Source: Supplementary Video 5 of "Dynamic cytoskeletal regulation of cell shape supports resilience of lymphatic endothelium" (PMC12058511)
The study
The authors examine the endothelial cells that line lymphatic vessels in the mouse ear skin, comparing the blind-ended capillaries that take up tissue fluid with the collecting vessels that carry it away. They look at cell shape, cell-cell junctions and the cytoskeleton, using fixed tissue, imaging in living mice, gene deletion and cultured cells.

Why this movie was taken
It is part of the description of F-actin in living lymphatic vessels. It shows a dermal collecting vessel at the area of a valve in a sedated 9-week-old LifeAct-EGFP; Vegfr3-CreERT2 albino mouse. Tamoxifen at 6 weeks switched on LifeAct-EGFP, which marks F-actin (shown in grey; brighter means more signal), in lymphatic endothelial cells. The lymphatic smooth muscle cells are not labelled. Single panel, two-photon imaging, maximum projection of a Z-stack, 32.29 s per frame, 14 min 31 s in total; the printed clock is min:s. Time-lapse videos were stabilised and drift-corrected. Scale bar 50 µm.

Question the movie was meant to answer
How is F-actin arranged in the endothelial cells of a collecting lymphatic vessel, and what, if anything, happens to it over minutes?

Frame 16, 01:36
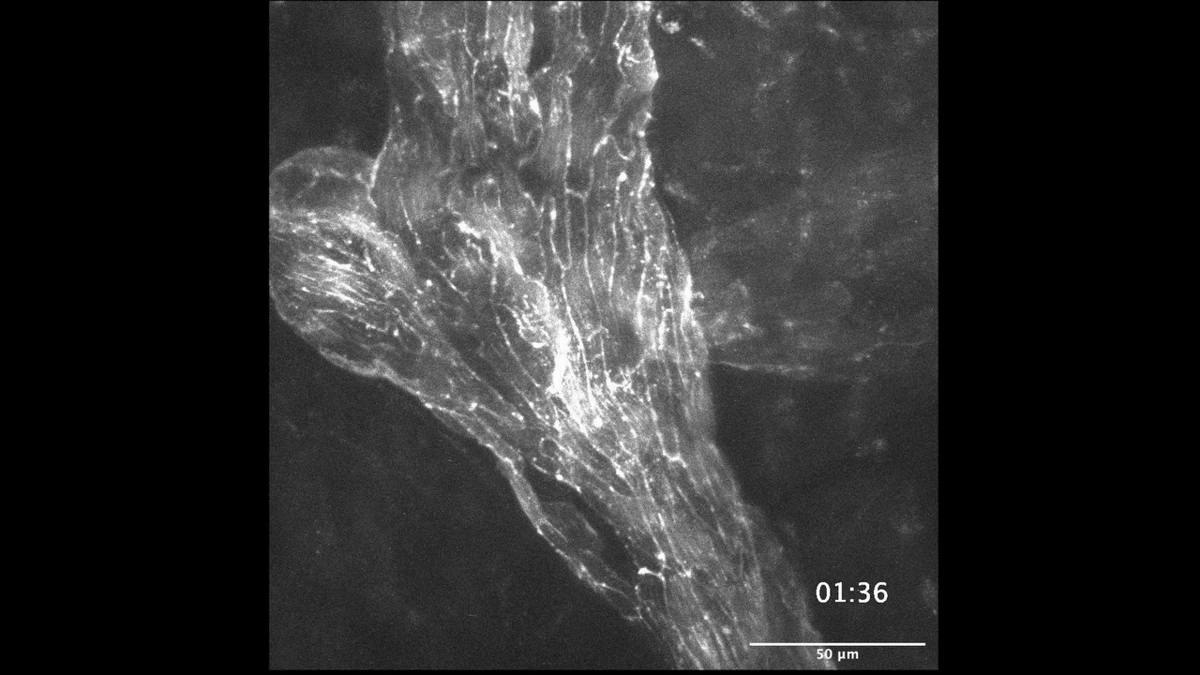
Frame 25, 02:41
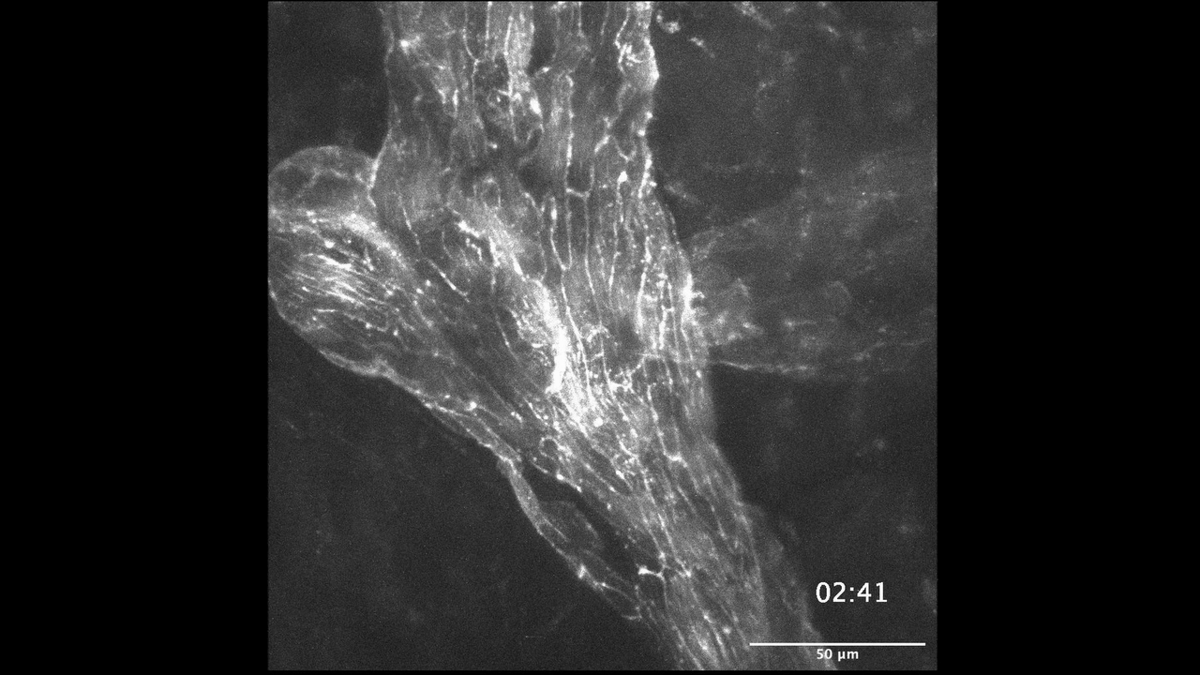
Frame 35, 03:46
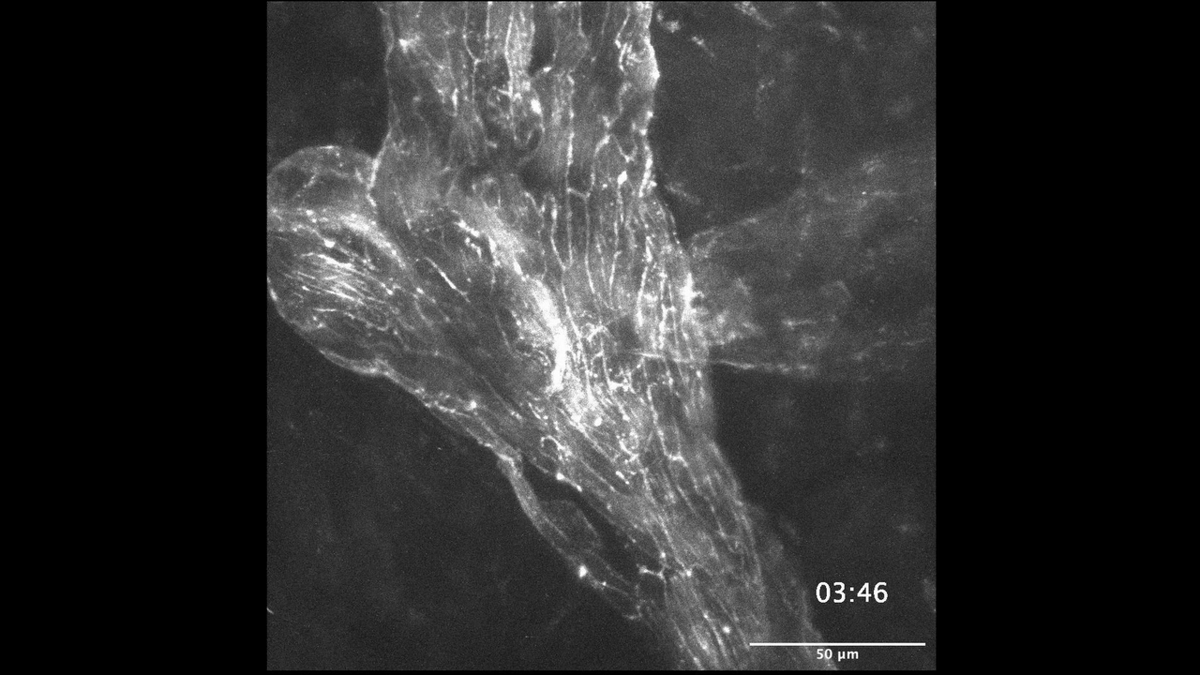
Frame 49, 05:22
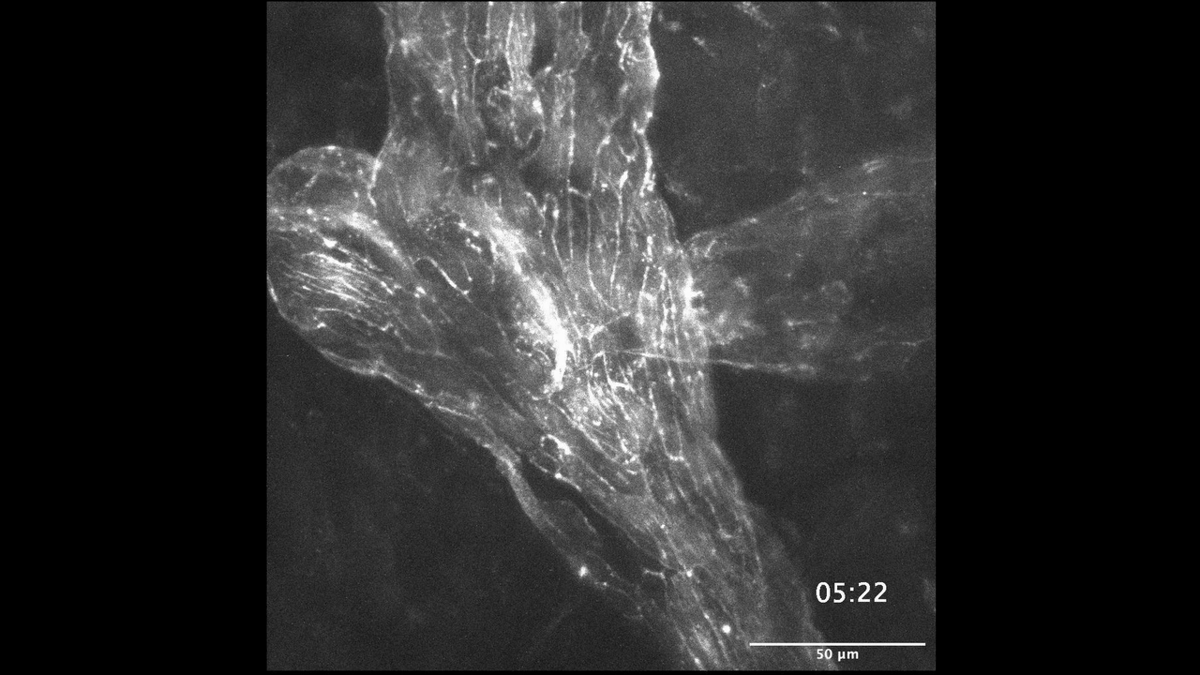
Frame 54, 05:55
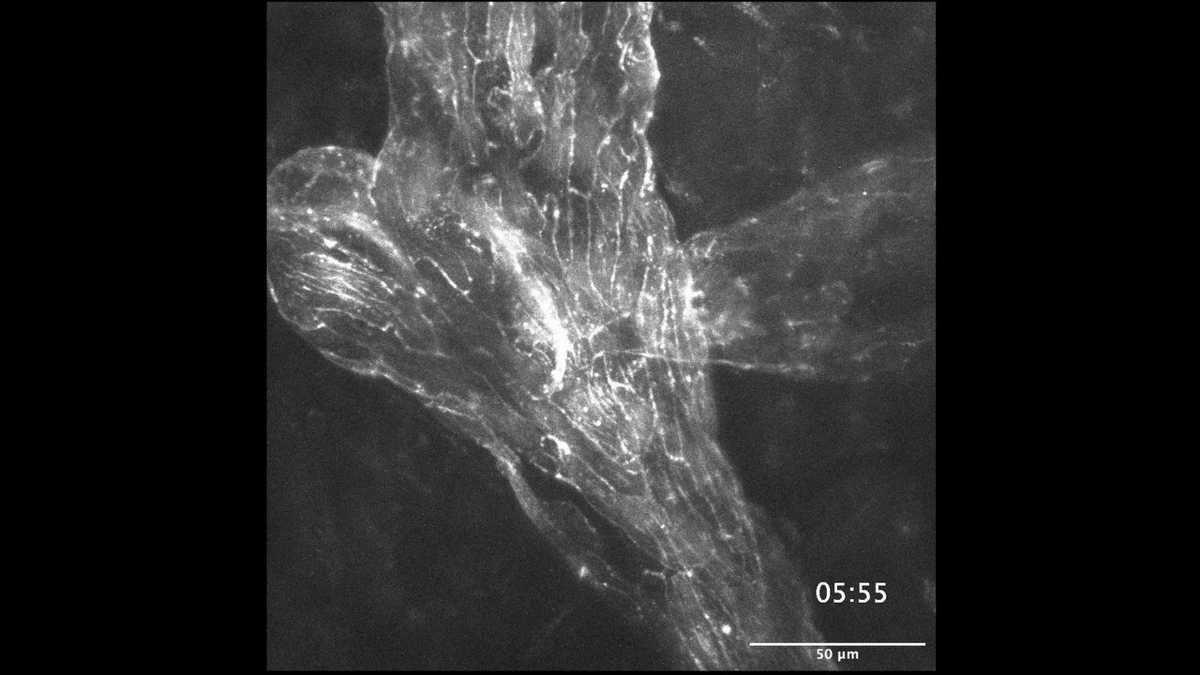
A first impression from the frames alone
Small cortical F-actin hook gains actin, stays bright through the depth jump, then becomes a nearly closed ring. Seen: a faint arc or ring about 5-6 µm across is present by 01:36 and is an open hook by 03:46. One limb brightens from about 04:50-05:22 while its surroundings dim. It stays a bright patch through the 06:27-07:32 jump, when most fine structures revert to their early look. By 13:26-14:31 it is a nearly closed ring with a bright cap. In broadly matched early views (00:00-01:36) it was faint, so depth drift alone explains it poorly. Inference: cortical actin assembled and was reshaped over several minutes at a cell edge, perhaps where two cell ends overlap, as a junctional ruffle or lamella would. Macropinocytosis or an immune cell crossing underneath are other possibilities. It stands out because neighbouring borders persist.

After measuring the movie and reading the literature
Small actin hook thickens in "static" lymphatic vessel
In one living collecting lymphatic vessel, one 5-6 µm hook of actin thickens and brightens relative to its surroundings over several minutes; this may be a small reshaping of a cell edge, but local shifts in depth or tilt could also explain it.

The test that would settle this, signal summed through 3D-registered raw stacks, cannot be run on published projections. A substitute came out mixed. Predicting the hook from shared trends of nearby sites, one trend explains 5% of its time course but two explain 73% and remove its late excess. Because such trends can also absorb genuine slow change, this does not disprove reshaping, but it lowers confidence.

Collecting lymphatic cells are long, tightly joined and thought to be quiet, unlike lobed capillary cells whose edges ruffle. The authors say this vessel shows no noticeable cortical actin remodelling. The finding concerns 1 hook in 1 vessel of 1 mouse.

The hook is real and already present at 0:00. Its cap rises in local contrast from about 0.4 to 1.37 by 5:55, before the abrupt view change, then dips and ends near 1.1. Its limb widens from about 1.3 to 2.4 µm, later 1.8-2.0, though width readings are noisy. It ranks first of 407 spots in the strictest sustained-gain test, a description only, since it was chosen by eye. Against a vessel-wide depth proxy it does not retrace its path: contrast is about 2.5 times higher late than early.

Much speaks against a strong claim. Absolute limb brightness goes 125, 120, 148, 127 while neighbours fade, and ring closure fluctuates. Ten spots pass 0.5 under another binning, and 15 gains and 17 losses exceed the hook's gain in the early-to-7:32 comparison.

Companion Video 6 shows part of the same vessel in one plane. The hook is not resolved there (0 of 1). At another cell end a second actin arc strengthens within about a minute while long borders hold; 16 of 1031 boxes rise more. A gain metric did not list that end among its top four sites, and focus change is not excluded.

I favour local reshaping of a cell edge at about 48%, with local tilt, depth or contraction at about 42%. Relative brightening and widening are seen; actin assembly, an overlap, cell identity and mechanism are untested. The nearest known behaviour is junction-based lamellipodia in zebrafish vessels, median 6 min, and at the poles of elongated cultured and sprouting endothelial cells. The source paper's opened figures plot no collecting-vessel actin over time. What would be new is only the place: a possible local exception in an adult collecting vessel. Interest is low to modest.

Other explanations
1. Local depth, tilt or contraction change: ~42%. For: vessel-wide view change at 6:27-7:32; early and late views never match well; hook trace largely reproduced by two shared local trends. Against: a single local trend explains only 5%; hysteresis against the vessel-wide proxy.

2. Neighbours fading: contributes, ~5% as whole cause. For: neighbours fall ~20%, limb ends where it began. Against: limb rises to 148, above its start, and widens.

3. Macropinocytic cup or leukocyte beneath: ~4%. For: ring-like shape. Against: stays in place 14 min without internalising; leukocytes should not carry the label (inference from Cre design). No tracer or leukocyte marker, so untested.

4. Drift, splice, noise or averaging alone: ~1%. Drift under 1 px; averaging smooths over 3 frames only.

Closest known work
Nearest opened: PMC6119192 (passages read). Junction-based lamellipodia in zebrafish vessels, F-actin and VE-cadherin, median 6 min, along the vessel axis. Same: duration, junction-like actin. Differs: developing blood vessels, oscillating, junction markers. Left as new: only a candidate event in an adult mouse collecting lymphatic.

PMC12058511 (source, opened): minute-scale actin remodelling at capillary lobes; collecting-vessel actin called stable.

PMC5738342 (opened, passages): junction-associated intermittent lamellipodia, large at poles of elongated cells, Arp2/3 driven; culture and sprouting retina, few plaques in adult vein.

PMC7815704 (opened, passages): review of these.

PMC3480364 and PMC7478896: abstract openings only.

Six searches found no live report of such events in adult collecting lymphatics.

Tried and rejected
- Raw brightness ranking: limb only 97th, then 73rd percentile.
- Whole-vessel frame matching: no good early/late match, so a lateral-branch proxy was used.
- Local-trend regression: does not isolate the hook once two trends are allowed.
- Progressive ring closure: rejected.
- Same hook in Video 6: field maps at 0.35x (match 0.60) but hook not resolved.
- Sustained-gain metric on Video 6: maxima only 0.35, lobe not among the top four sites; box ratio puts the lobe behind 16 of 1031 overlapping boxes.
- Not run, data lacking: raw 3D stacks, junction or membrane marker, tracer, Arp2/3 or Rac1 inhibition.

